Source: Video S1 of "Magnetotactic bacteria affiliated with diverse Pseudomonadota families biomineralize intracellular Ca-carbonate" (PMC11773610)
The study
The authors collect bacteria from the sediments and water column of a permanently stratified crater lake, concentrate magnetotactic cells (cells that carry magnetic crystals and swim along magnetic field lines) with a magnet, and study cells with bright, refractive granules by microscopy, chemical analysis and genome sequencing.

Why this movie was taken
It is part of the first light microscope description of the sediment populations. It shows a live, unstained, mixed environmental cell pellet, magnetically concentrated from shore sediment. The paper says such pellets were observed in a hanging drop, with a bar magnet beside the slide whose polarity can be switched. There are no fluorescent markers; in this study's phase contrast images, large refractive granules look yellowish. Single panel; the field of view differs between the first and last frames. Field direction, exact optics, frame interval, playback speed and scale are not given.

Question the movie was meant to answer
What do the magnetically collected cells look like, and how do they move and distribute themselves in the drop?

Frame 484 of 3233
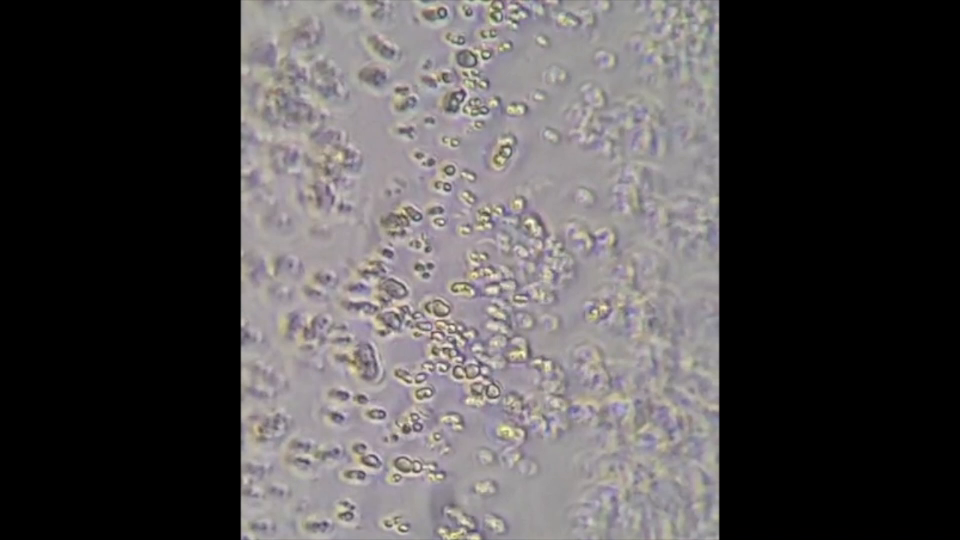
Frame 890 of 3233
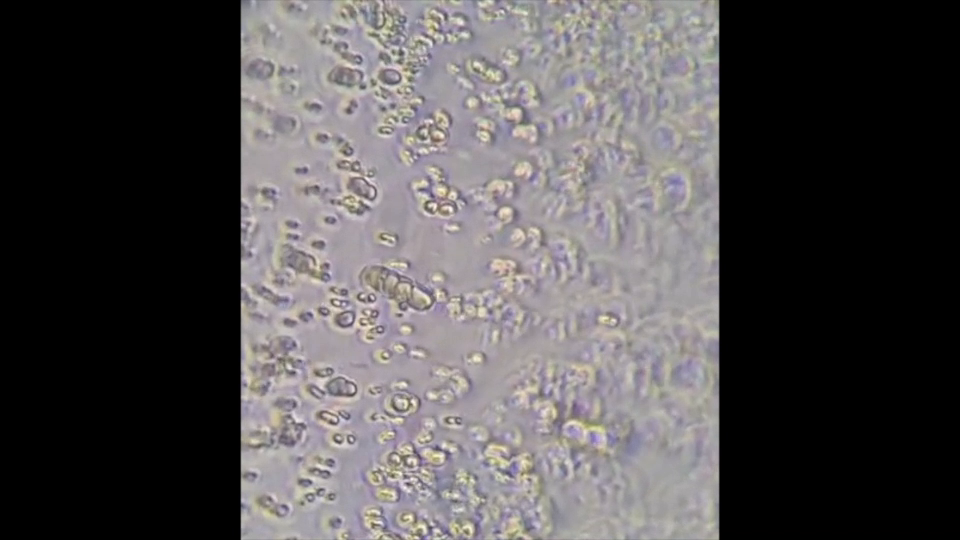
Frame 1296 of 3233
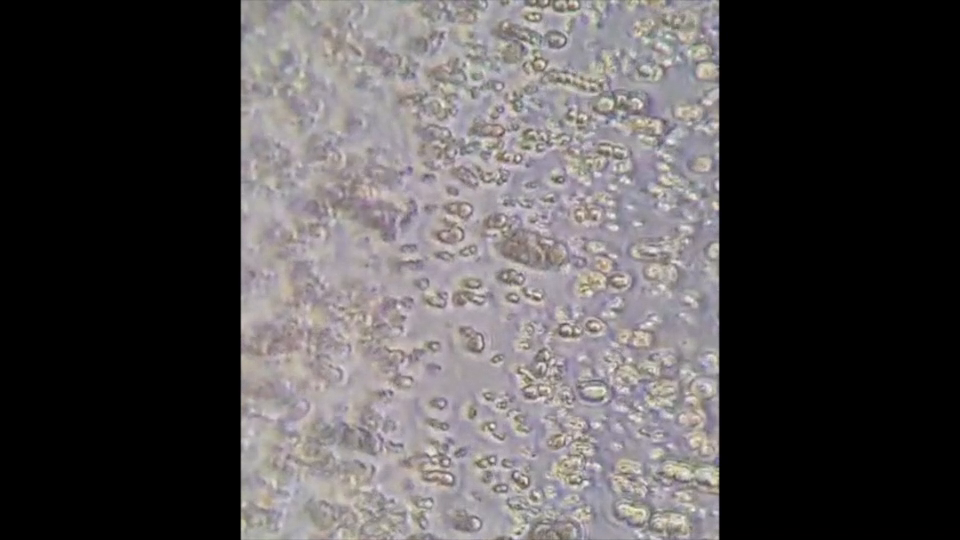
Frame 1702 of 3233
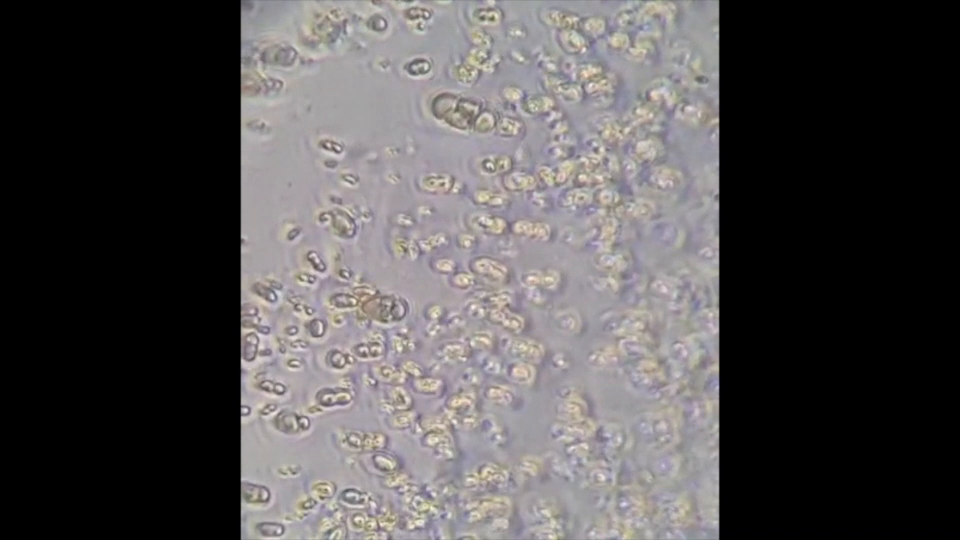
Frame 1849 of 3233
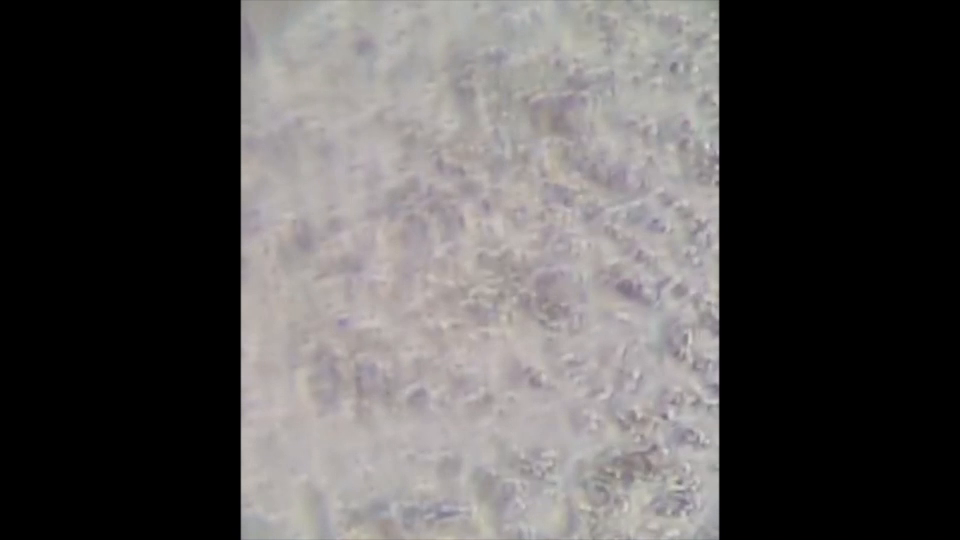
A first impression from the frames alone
A beaded rod swings its tilt repeatedly while staying in place. The rod slopes one way at frame 1291 and the opposite way five frames later, with arched outlines between, while its large neighbour keeps its tilt. This is the strongest sign of a working motor in the movie. Inference: a curved or helical cell, perhaps tethered or stalled against the surface, turns about its long axis so that its projection swings. The row of beads could mark granules along a curved cell, and the arched beaded bodies at frames 646-738 might be the same type. Repeated pushing by neighbours remains possible.

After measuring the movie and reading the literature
Some long bacteria rhythmically flip slope or bend
In this movie, four of five long, curved or rod-shaped magnetic bacteria examined repeatedly flip their apparent slope or bend while advancing little, which is probably the body rolling about its long axis, though the roll itself could not be tested.

The swing is real, but its cause cannot be tested here. Only every sixth frame is available and the frame rate is unknown, so the decisive test, following the cell through its intermediate positions, cannot be run.

The listed rod reverses its slope in 6 of 7 steps between frames 1273 and 1315. The miss, 1285 to 1291, falls where focus changes quickly. Its image repeats after 12 frames in 3 of 5 pairs (0.51-0.70) but not in the two earlier pairs, and not after 24 frames. So repeated swinging is shown; a steady period is not.

A second rod nearby, frames 1231-1279, is the stronger case. It is clearly curved and its arch inverts in 8 of 8 steps, the last one weak. It resembles itself at 0.71 after 12 frames and 0.25 after 6. The alternating pattern is rare: 2 of 258 patches in the first window, both on the listed rod, and 7 of 235 in the second, 4 of them on or beside the second rod. Two more rods, at 625-679 and 2323-2413, cycle less regularly. A similar beaded rod at 625-679 does not flip. Thus 4 of 5 rods examined swing.

The best reading is a stiff, curved cell rolling about its long axis, so its bend shows from alternating sides. Mirrored images match the next sample better than unmirrored ones in 7 of 7 pairs for the second rod and 5 of 6 for the first, but in 0 of 9 for the third; and for the second rod an in-plane half turn matches equally well. Body bending, or rocking in plane for the listed rod, remains possible. Neighbour pushes fit the second rod poorly. Flagellar drive is inferred. The first three rods shift only a little against their surroundings; whether they are blocked or loosely held is untested.

The source paper supplies much of the biology. Its morphotype 2 is a curved rod with 5 to 12 granules in a row, flagella at both poles and 'very fast undulatory' swimming. The passages and figures opened do not measure body roll. The nearest paper opened, on Helicobacter suis, describes the projected shape of a helical body changing as it rotates and uses the swinging angle to estimate rotation. What remains as new is a descriptive example in granule-filled magnetotactic rods.

This is a sound but modest finding. The original file at full rate, with its frame rate, would show whether the bend passes through an edge-on view, as rolling predicts.

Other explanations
1) Pushing by neighbours: A's missed reversal and the irregular C and E fit it somewhat; B's 8 of 8 inversions and the patch test (2 of 258; 4 of 7 positives among 235) speak against. About 0.06. 2) Active body bending: gives the same two shapes at this sampling and is not excluded by pixels; thought unlikely in a walled cell packed with mineral (inference). About 0.08. 3) In-plane rocking of a stiff, held rod: fits A, which looks nearly straight in several frames, about as well as roll does at this sampling; B's bend inversion does not fit simple rocking. About 0.2 for A, 0.08 overall. An in-plane end-for-end turn of B fits the similarity test equally but would need a half turn about every 6 frames in a crowd (inference: unlikely). 4) Focus, drift or codec: focus and stage do change, but a one-way change cannot alternate and the static rod D and lobed neighbour do not; kept frames 1225-1345 are not repeats. About 0.02. 5) Switched field: would turn magnetic neighbours too. About 0.01. Surface tether: not tested; A, B and C each shift slightly, which gives it no support but does not exclude a loose hold.

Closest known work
Nearest paper opened: PMC6158295 (passages), Helicobacter suis, helical with a flagellar tuft at each pole. Same: the 2D projection of the body changes shape as it rotates, and the swinging alignment angle is used to estimate body rotation. Differs: organism, time resolution, roll actually measured. PMC11773610 (source, passages): same cell population, undulatory swimming named, roll not measured. PMC7175107 (passages): amphitrichous magnetotactic spirilla and ping-pong motion of large rods; no swinging granule-filled rods in the passages read. PMC12710302 (word search, no motility match). PMC7010408 and PMC7332011: not opened, abstracts only. Left as new: a descriptive example in granule-filled magnetotactic rods, 4 of 5 rods in one movie.

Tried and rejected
Automatic midline fits: overlays often off the body; curvature discarded because it neither tracked rod B's visible inversion nor separated B from static D. Slope signs kept for rod A only. Rotation frequency: not estimated, because of 6-frame sampling and unknown frame rate. Mirror test: favours a mirror in B and A, not C, and cannot separate a mirror from an in-plane half turn in B. Lag-12 patch test in the C window: 0 of 118 positive, as an 18-frame cycle would give, but no matched lag-18 patch test was made for that window. Scan hits near 1363 not counted (low similarity at every lag); hits at 1123, 1393, 1543, 1873 not viewed. Large lobed bodies at 2005-2041 and 3217-3229 viewed, no swing. The earlier wording that all rods creep along their axis was withdrawn: only A does clearly. The source paper was read alongside early measurements, before the explanation was final.

